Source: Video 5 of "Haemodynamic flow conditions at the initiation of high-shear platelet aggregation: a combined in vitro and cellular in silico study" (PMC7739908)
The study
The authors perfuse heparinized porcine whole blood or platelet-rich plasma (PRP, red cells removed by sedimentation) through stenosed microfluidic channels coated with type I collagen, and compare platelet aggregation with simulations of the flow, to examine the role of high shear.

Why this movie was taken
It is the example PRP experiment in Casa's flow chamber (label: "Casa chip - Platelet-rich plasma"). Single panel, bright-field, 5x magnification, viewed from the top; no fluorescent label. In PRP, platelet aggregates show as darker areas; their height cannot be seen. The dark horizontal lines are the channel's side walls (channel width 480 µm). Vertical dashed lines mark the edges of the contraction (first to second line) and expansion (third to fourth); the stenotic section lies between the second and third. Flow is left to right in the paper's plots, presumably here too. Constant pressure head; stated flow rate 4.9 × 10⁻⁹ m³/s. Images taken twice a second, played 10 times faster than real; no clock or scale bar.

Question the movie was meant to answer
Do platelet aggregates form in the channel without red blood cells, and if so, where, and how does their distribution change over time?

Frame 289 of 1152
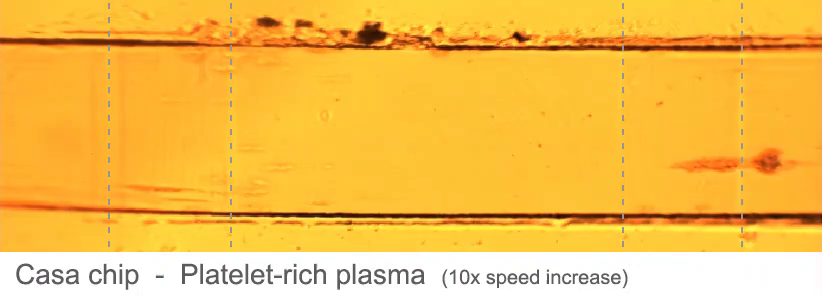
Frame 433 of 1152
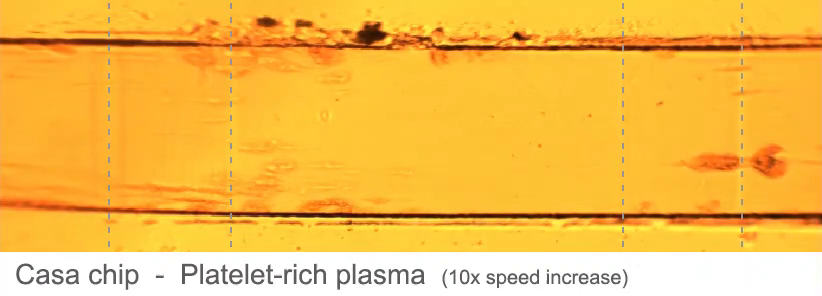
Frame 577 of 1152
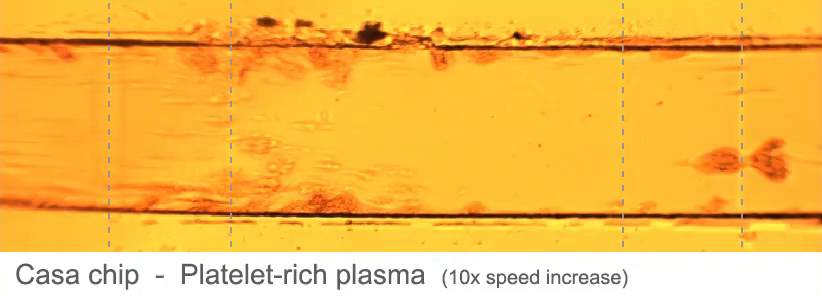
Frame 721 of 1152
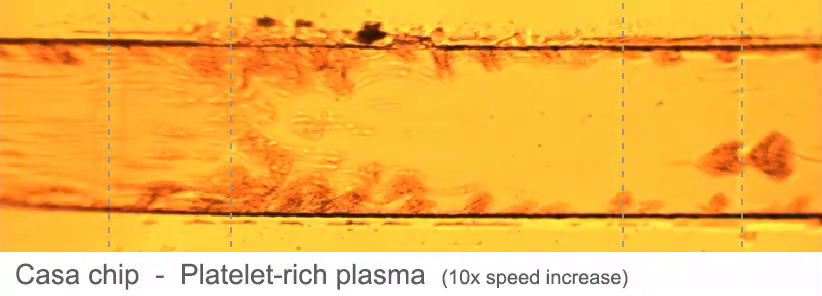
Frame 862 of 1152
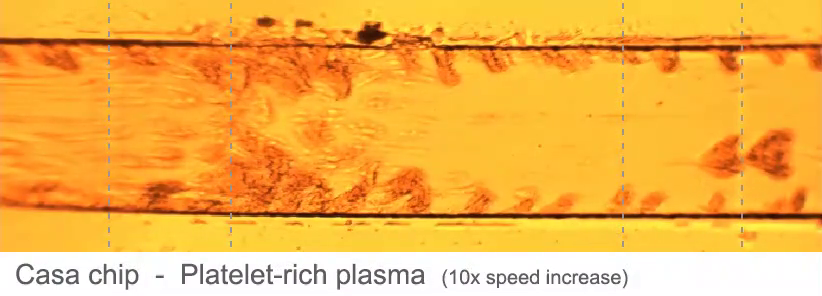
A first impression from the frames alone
Capture sites arise in an oblique staggered array and fuse into a slanted ridge instead of extending single streaks downstream. Seen: by frames 289-433 short streaks lie stepped diagonally to one another. They widen into islands by 493-577 and fuse into an oblique ridge by 657-756, with neighbouring streaks bending around it. Established: an obstacle in a shallow channel diverts flow to its flanks and raises shear there. Inference: each platelet island may favour the next capture beside and behind it, by local shear or shed agonist, so a slanted barrier builds itself across the channel. This would turn scattered streaks into an occluding mass without uniform coating.

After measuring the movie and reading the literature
Scattered platelet streaks thicken and merge into ridge
In red-cell-free plasma in one movie, scattered platelet streaks at the entrance of a narrowing thicken and two of them merge into a slanted ridge, but no rule linking new streaks to the flanks of earlier ones could be detected.

The first reader saw streaks stepped diagonally fuse into an oblique ridge and proposed that each platelet island seeds the next beside and behind it. The ridge exists, once, in one movie. The rule is not supported, and its decisive tests, a flow simulation and printed capture spots, were not done.

What went against the rule. New streaks were not detectably commoner obliquely downstream of earlier islands: 18, 11 and 10 births at three thresholds against 17.0, 13.2 and 10.9 expected (n=32, 28, 25). Restricting the comparison to unoccupied surface gives 16, 12 and 8 against 14.0, 12.6 and 9.0. Obliquely upstream births were slightly above chance, not significantly. The test catches a strong planted downstream rule 90% of the time but a half-strength one only 38%, so a weak rule remains possible. Of four named neighbours, three arose upstream of the first island and one in line behind it. Fusion has no clear preference for oblique pairs: 3 of 13 oblique, 2 of 4 in-line and 2 of 5 lateral pairs newly bridged between frames 433 and 757. Streaks also lengthen downstream: 5 of 7 isolated ones gained at least 10 pixels.

What is seen. Island B is detectable at frame 171, A at 221. The gap between them is nearly empty to frame 433 and filled by about 689-757, and the joined mass lies about 30 degrees across the flow. The earlier stagger slants the other way, so array and ridge are not one structure. Bending of neighbouring streaks is weaker than it looks: 13.7 degrees falls to 7-8 with the ridge masked, 3-4 was already there at frame 559, and an adjacent box shows no rise.

My own first reading also needed narrowing. Births are spaced wider than a simple null (p<0.002 to 0.056); allowing for occupied surface weakens this (p 0.058 to 0.35). Independence is therefore not shown. Fig 2a shows machining-like marks on the chip, so fixed surface features stay a live rival.

The best account is scattered capture at the upstream stenosis, somewhat earlier near side walls, then thickening and merging of near neighbours. Casa whole blood shows scattered islands too, without an oblique excess; the ridge has no comparable second movie. Cause, molecules, local flow and surface are untested.

The source paper reports upstream strings and side-wall starts, and its figures show streaks and oblique islands. The nearest paper, PMC7596481, uses the same devices and describes aggregates growing along the flow and then becoming mountains perpendicular to it. What is left is the timing of one fusion and a negative siting count.

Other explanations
1. Self-propagating oblique capture (first reader), about 8%. For: the A-B ridge; obliquely-upstream births slightly above null (14/13/9 against 11.0/10.3/7.8, not significant). Against: 3 of 4 named neighbours arose upstream of B; no downstream excess in 2 movies; 3 of 13 oblique pairs fused, no more than in-line (2 of 4) or lateral (2 of 5). Only a strong downstream rule is made unlikely.
2. Fixed surface marks choose the sites, about 13%. For: Fig 2a shows curved machining-like marks in the stenotic section and stripes on the ramps of the Casa chip; striations at x 200-230 and a faint spot near C in our background. Against: none visible at A or B, though compression could hide them. No second run of the same chip, so untested.
3. Projection of roof and floor islands that only look joined, about 7%. For: no height information. Against: progressive filling of the gap.
4. Compression or drift artefact, about 2%. Against; persistence over hundreds of frames.

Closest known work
PMC7596481 (opened; same group and devices), the nearest: PRP aggregates grow first along the flow, then rise and contract into mountains perpendicular to the flow as it slows; spacing 152 ± 8 µm; start on U-shaped strings at the chamber corners; mechanism stated as unclear. Same: streak to cross-flow mound. Left as new: only the timed fusion of 1 pair of off-centre islands and the siting statistics, which are negative.
PMC6863762 (opened): vWF nets grow in patches at high shear with vWF from captured platelets; local feedback proposed for mountains and valleys. Same: patchy self-reinforcement. Differs: no diagonal siting in the passages read.
PMC4682839 (opened): simulated flow around grown thrombi. Differs: no siting of secondary thrombi in the passages read.
PMC7739908 (source, opened).
PMC10275038, PMC6833312: seen in search only, not opened.

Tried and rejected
Nearest-neighbour angle test: planted-pattern power at most 33%, replaced by checks. Power was never measured for upstream, in-line or lateral rules. Flank tilt as evidence of flow diversion: withdrawn as a strong claim because about half or more of the rise disappears with the ridge masked. 'Independent' nucleation: withdrawn. Extension lengths for 13 of 20 streaks merged with neighbours and are not used. Global threshold connectivity percolates by fr 481-511. One -14 px registration value at fr 1151 is from a strip 30 rows high that gave no similar shift in the other two strips, taken as a failed fit. In-line deficits in Video 4 may be detector merging. Flow direction was not derived; left to right from the Fig 13 legend.

